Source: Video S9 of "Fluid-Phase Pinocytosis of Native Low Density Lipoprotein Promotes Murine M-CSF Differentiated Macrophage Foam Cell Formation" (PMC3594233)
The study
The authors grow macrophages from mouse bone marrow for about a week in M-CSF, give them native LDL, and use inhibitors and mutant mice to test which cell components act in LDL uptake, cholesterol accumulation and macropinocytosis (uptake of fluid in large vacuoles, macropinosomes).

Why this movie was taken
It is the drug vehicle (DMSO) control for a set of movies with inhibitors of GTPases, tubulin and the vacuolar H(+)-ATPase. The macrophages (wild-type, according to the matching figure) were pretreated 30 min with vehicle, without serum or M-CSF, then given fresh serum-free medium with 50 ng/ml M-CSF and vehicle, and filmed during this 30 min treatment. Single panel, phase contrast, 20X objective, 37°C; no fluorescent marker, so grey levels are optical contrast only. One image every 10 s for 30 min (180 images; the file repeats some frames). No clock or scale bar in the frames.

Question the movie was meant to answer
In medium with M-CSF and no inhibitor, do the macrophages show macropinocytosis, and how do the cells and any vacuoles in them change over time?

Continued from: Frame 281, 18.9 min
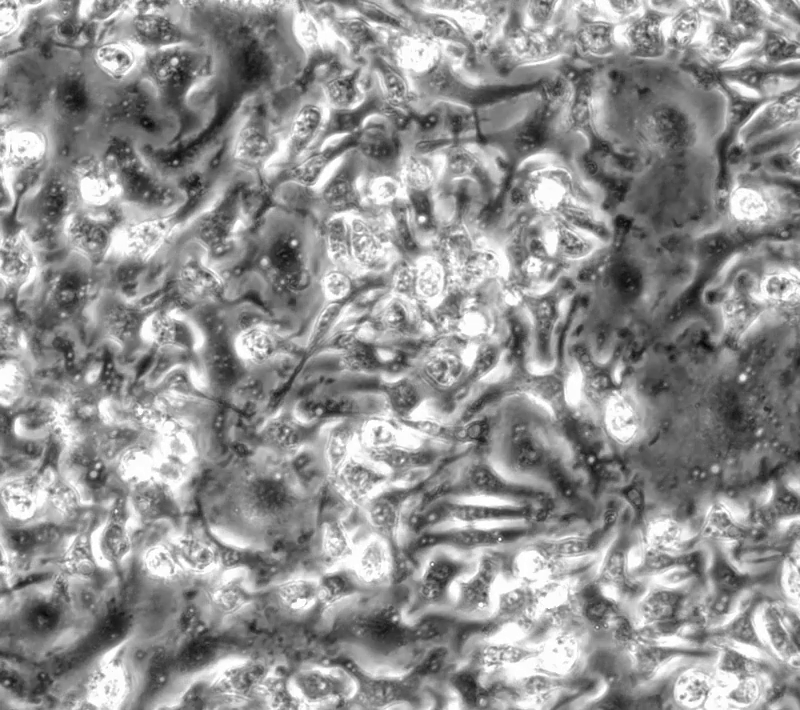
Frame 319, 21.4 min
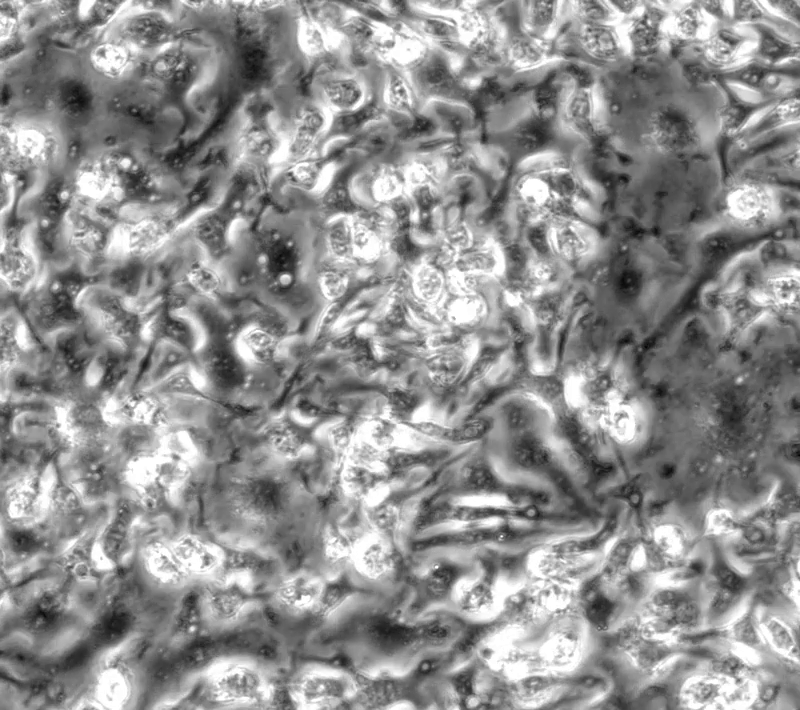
The thinly spread macrophage forms its largest vacuole so far. At the lower nuclear edge, a dark fold curves round a pale crescent at about 18.9 min, among several small vesicles. The crescent fills out and rounds up, and by 19.8–20.1 min it is a bright, sharply bounded sphere nearly twice as wide as when first measured. It then stays through 21.4 min. The crescent and dark rim suggest a macropinocytic cup closing round medium; the disappearance of small vesicles beside it suggests that fusion adds to it. The seal itself is not resolved, but a growing, rounding body in otherwise softening focus is not a focus artefact.

On a spindle-shaped cell below the cluster, a dark-rimmed ring is clear from about 19.1 min and persists. That outlasts most ruffles and may be a sealed macropinosome, but its closure is unseen.

The flat lower-central cell's smooth, curved lower border becomes less distinct, by spreading or through defocus. In the cluster, one of the two flattened granular neighbours becomes refractile again by 19.8 min, and a cell below it compacts into a bright sphere by 20.2 min: rounding remains reversible, without visible division.

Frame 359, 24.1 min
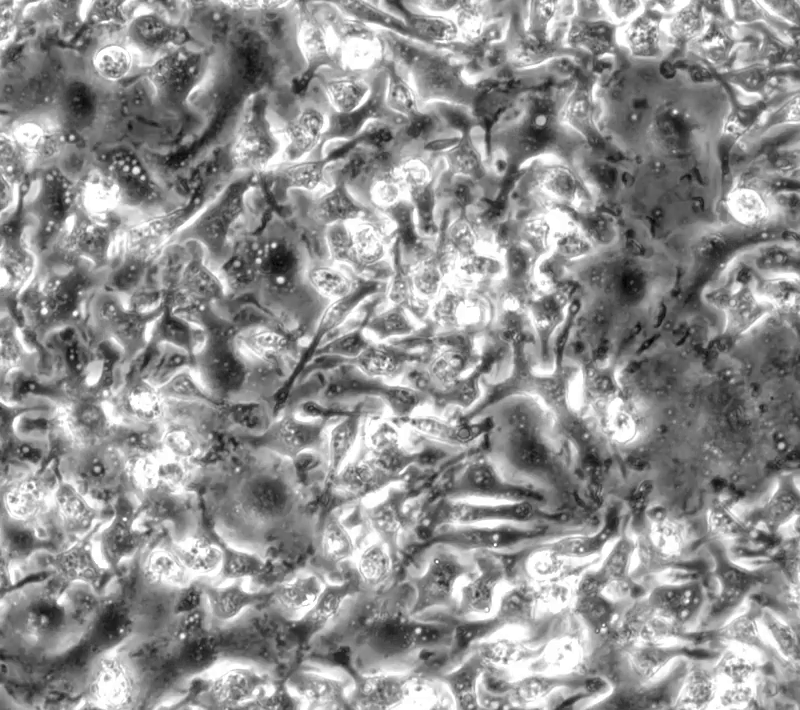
The macrophages appear to hold far more vacuoles and ruffles at the end of this interval, but the abrupt, field-wide sharpening between 23.9 and 24.1 min is a focus change, not a burst of uptake. It ends a blur that had deepened over the preceding ten minutes, so counts and apparent losses in that period were partly focus-dependent. In the sharper plane, pale vesicles appear in nearly every flat cell and dark curled folds crowd the right-hand flat cells.

The large vacuole at the lower nuclear edge of the thinly spread macrophage can be followed throughout. It narrows gradually, and in the sharp frame at 24.1 min it is about two thirds as wide as at 20.1 min. Part of the difference is optical, but gradual shrinkage fits a sealed macropinosome losing fluid. In a cell near the left edge, a vesicle group is already conspicuous by 23.3 min, consistent with vacuole accumulation or growth.

At the cluster's upper right, a compact refractile cell enlarges and becomes irregular from about 21.9 min; its place is later occupied by a granular, duller body, suggesting flattening or displacement. No division is visible.

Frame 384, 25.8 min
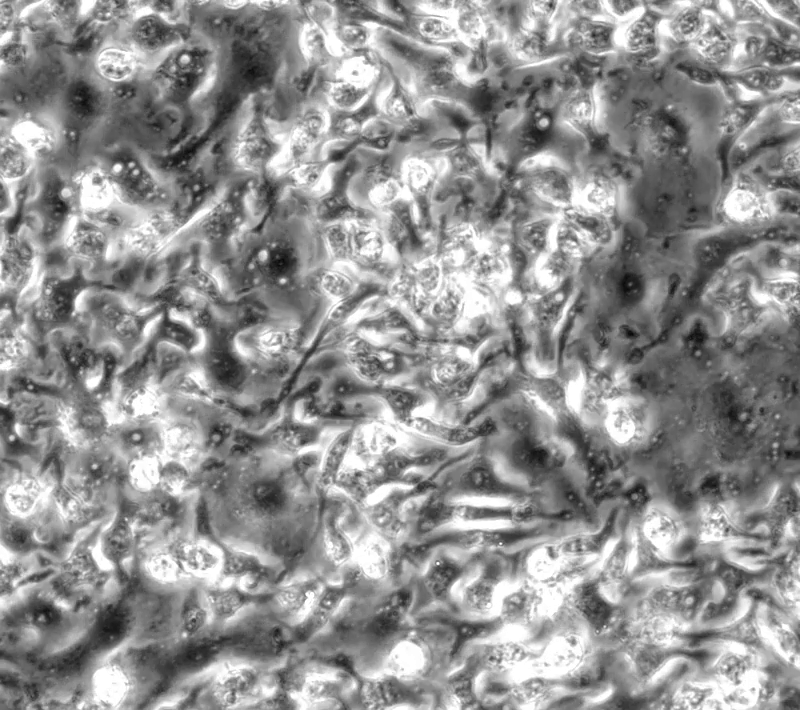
The macrophages fuse vacuoles. In the thinly spread macrophage, two vesicles left of the nucleus enlarge and draw together, touch from about 25.3 to 25.6 min, and are replaced by a single oval vacuole at 25.8 min. It is about 1.4 times as wide as either parent, as expected if their membranes join, so this is fusion rather than a change of view. The long-lived vacuole at the lower nuclear edge persists beside it. In a vesicle-rich cell at upper left, several vesicles bunch together at about 24.8 min and become one bright sphere, larger than each of them, by 25.1 min, while others beside it stay separate. In macrophages generally, young macropinosomes fuse with one another and later with lysosomes.

Smaller vesicles fade elsewhere and a single vacuole above the rounded cluster gains a sharper rim from about 24.9 min; slow defocus may contribute to both. Ruffling declines on the upper right-hand flat cell: its dark curls thin out after about 25.3 min, leaving a smoother surface, probably a lull between actin bursts.

In the cluster, a compact refractile cell loses its outline and granular neighbours emerge, while another slides outward and then dulls, probably flattening.

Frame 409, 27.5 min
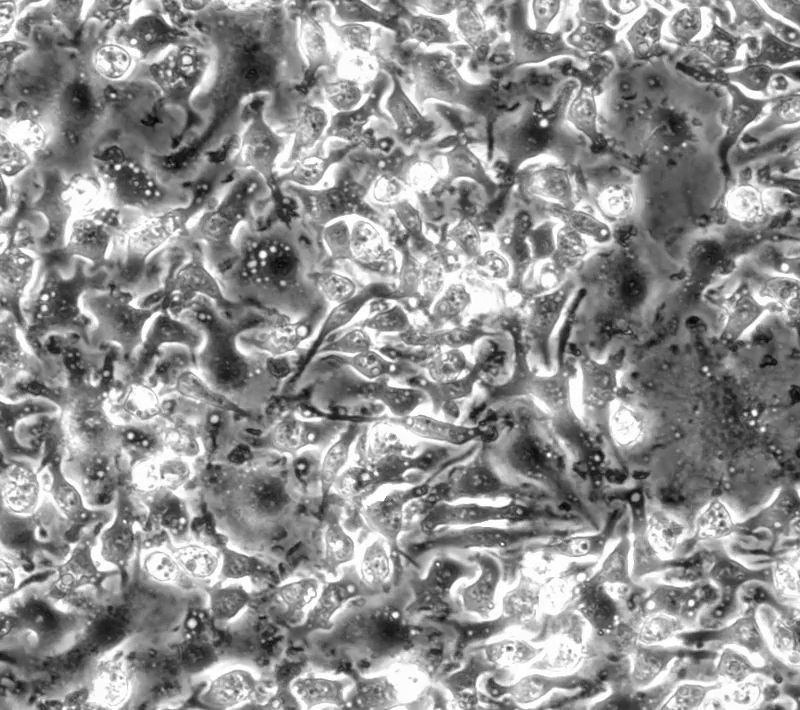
The macrophages carry many separate fluid-filled vacuoles and ruffle actively, but their sudden prominence between 27.0 and 27.2 min is another focus change across the whole field, not a surge of uptake. The vacuole that fused at 25.8 min in the thinly spread macrophage stays in place as the blur deepens and is still the largest, brightest sphere beside the nucleus when focus returns, so the fusion was real. Around it, roughly ten vesicles of mixed size come into view; most were probably present but unseen. The vesicle-rich cell at upper left also keeps a group of bright vacuoles before and after the jump.

Between 27.2 and 27.5 min, with focus similar, dark folds change shape at several margins, and one tangle below the left-hand cells opens into a ring, a possible forming cup without visible closure. The upper right-hand flat cell remains fairly smooth even in sharp focus, which supports a lull there. Above the cluster, a cell becomes compact and brightly refractile by 27.0 min, probably by rounding.

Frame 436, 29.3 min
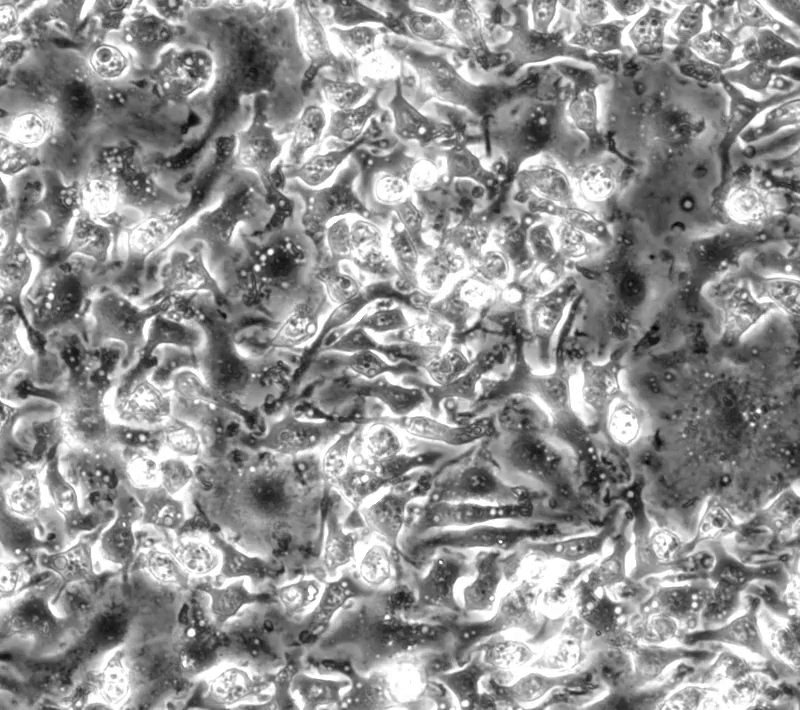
The macrophages are still macropinocytosing as the film nears its end, and the upper right-hand flat cell gives the clearest case. At its lower margin, a dark fold with a pale centre at 27.5 min widens into a pale patch capped by a dark crescent by about 27.7 min, and closes into a complete dark-rimmed ring by 28.0 min. The ring then stays round and moves toward the nucleus, by more than two of its own diameters by 29.3 min. A ruffle closing into a macropinosome that starts inward fits every step; only the final seal is too fine to see. From about 28.7 min a second dark crescent arches up near the same margin but does not close.

In the thinly spread macrophage, two touching vesicles left of the nucleus become one round vacuole at about 27.6 min, probably by fusion, and several separate ones remain. The vesicle-rich cell at upper left shows fewer bright vesicles, so its store was not lasting; shrinkage, or the refractile neighbour beside it, may explain this.

Below the rounded cluster, thin, dark arms spread from about 28.4 min, and the bright mass above shrinks as granular cells emerge, probably by flattening.

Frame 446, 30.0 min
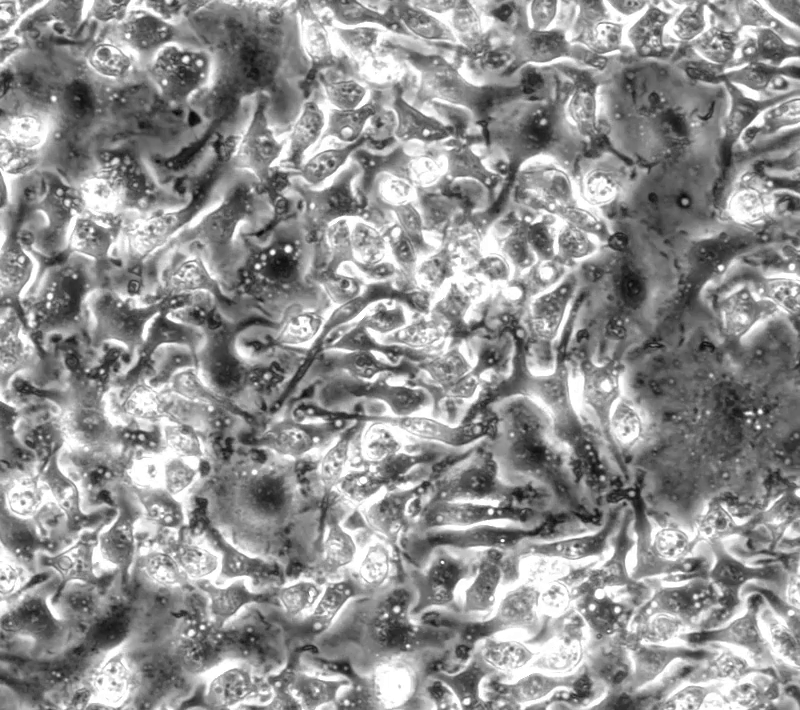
The macrophages are still handling macropinosomes as the film ends. The dark-rimmed vacuole on the upper right-hand flat cell continues inward, sharply outlined and slightly smaller by 30.0 min, as expected if fluid is leaving a sealed compartment. The second crescent at that cell's margin flattens by about 29.9 min without leaving a vacuole, so not every ruffle succeeds. New dark curls gather on the cell's upper part, and a compact dark ring appears on its lower left part from about 29.5 min, too recent to call a vacuole.

In the thinly spread macrophage, a crowd of small vesicles at the upper right of the nucleus condenses into one large bright sphere between 29.5 and 29.9 min, while vesicles on the other side keep their size. Fusion explains this better than focus. The refractile oval cell beside the lower right-hand flat cell dulls over the same time, perhaps flattening.

Overall, these vehicle-treated cells show persistent ruffling, vacuoles that form at margins, move inward, fuse and shrink, all asynchronously: continuing macropinocytosis. Focus drift prevents a reliable reading of net accumulation, and the film alone cannot attribute this activity to M-CSF or show LDL uptake.

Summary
In macrophages generally, M-CSF receptor signalling through PI3-kinase and Rac-family GTPases drives actin ruffles. Some close around medium as macropinosomes, which move inward, fuse and shrink (PMC4310286, PMC9203271). Here the macrophages ruffled from the first minutes to 30.0 min, in local bursts, and single vacuoles showed each later step. In the thinly spread cell, vacuoles appeared beside dark folds (3.0–3.6, 14.5, 18.0 and 18.9–20.1 min), and those of 14.5 and 18.0 min moved to the nucleus. Touching vesicles became one (about 1.0, 4.0, 5.1, 8.5, 15.7, 25.8, 27.6 and 29.9 min). Older vacuoles shrank over minutes: one at the lower left of the nucleus lost almost a third of its width from 9.6 to 13.2 min in steady focus. On the upper right-hand flat cell, a marginal crescent closed into a ring by 28.0 min and moved inward until the end. Meanwhile, rounded cells flattened, rounded up and slid over neighbours without visible division.

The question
Yes, very probably. Ruffling never stops across the field, and vacuoles form at ruffling margins, travel inward, fuse and shrink. The best evidence is the vacuole followed from a fold at 14.0–14.5 min to the nucleus by 16.2 min, the crescent that rounds into a large vacuole at 18.9–20.1 min, the fusion at 25.6–25.8 min, and the marginal ring of 27.5–30.0 min. The final membrane seal is too fine to see in phase contrast, and some growth may come from existing endosomes. Net accumulation cannot be judged: focus softens from about 13 min and is restored abruptly at 24.1 min, then drifts and is restored again at 27.2 min. This film has no cells lacking M-CSF and no fluid tracer. In the paper's companion films, cells without M-CSF ruffle less and contain fewer vacuoles than cells with it, which supports a role for the factor, although density and appearance differ between the films. LDL uptake is not shown.

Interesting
First, vacuole load differs between neighbours: the thinly spread macrophage keeps large perinuclear vacuoles, repeatedly refilled by new arrivals, while the flat lower-central cell mostly holds very fine vesicles. This could reflect different uptake or fusion rates. Confidence is moderate, since cell thickness and focus matter. Pulse-chase with fluorescent dextran in z-stacks would test it.

Second, processes converging beside the lower right-hand flat cell repeatedly carry dark folds, and a pale-centred ring stays there from about 13.5 to 23.6 min. It could be a long-lived vacuole at a process tip, or a gap enclosed by touching processes. Confidence in its persistence is high, in its nature low. A membrane label with a fluid tracer would tell a vacuole from a gap.

Third, rounded macrophages reversibly flatten and glide over neighbours. This could mean adhesion turnover after M-CSF restoration, or a weakly attached subpopulation. Confidence is high for the shape changes, low for the cause. Filming with and without M-CSF, with adhesion and viability markers, would separate these.

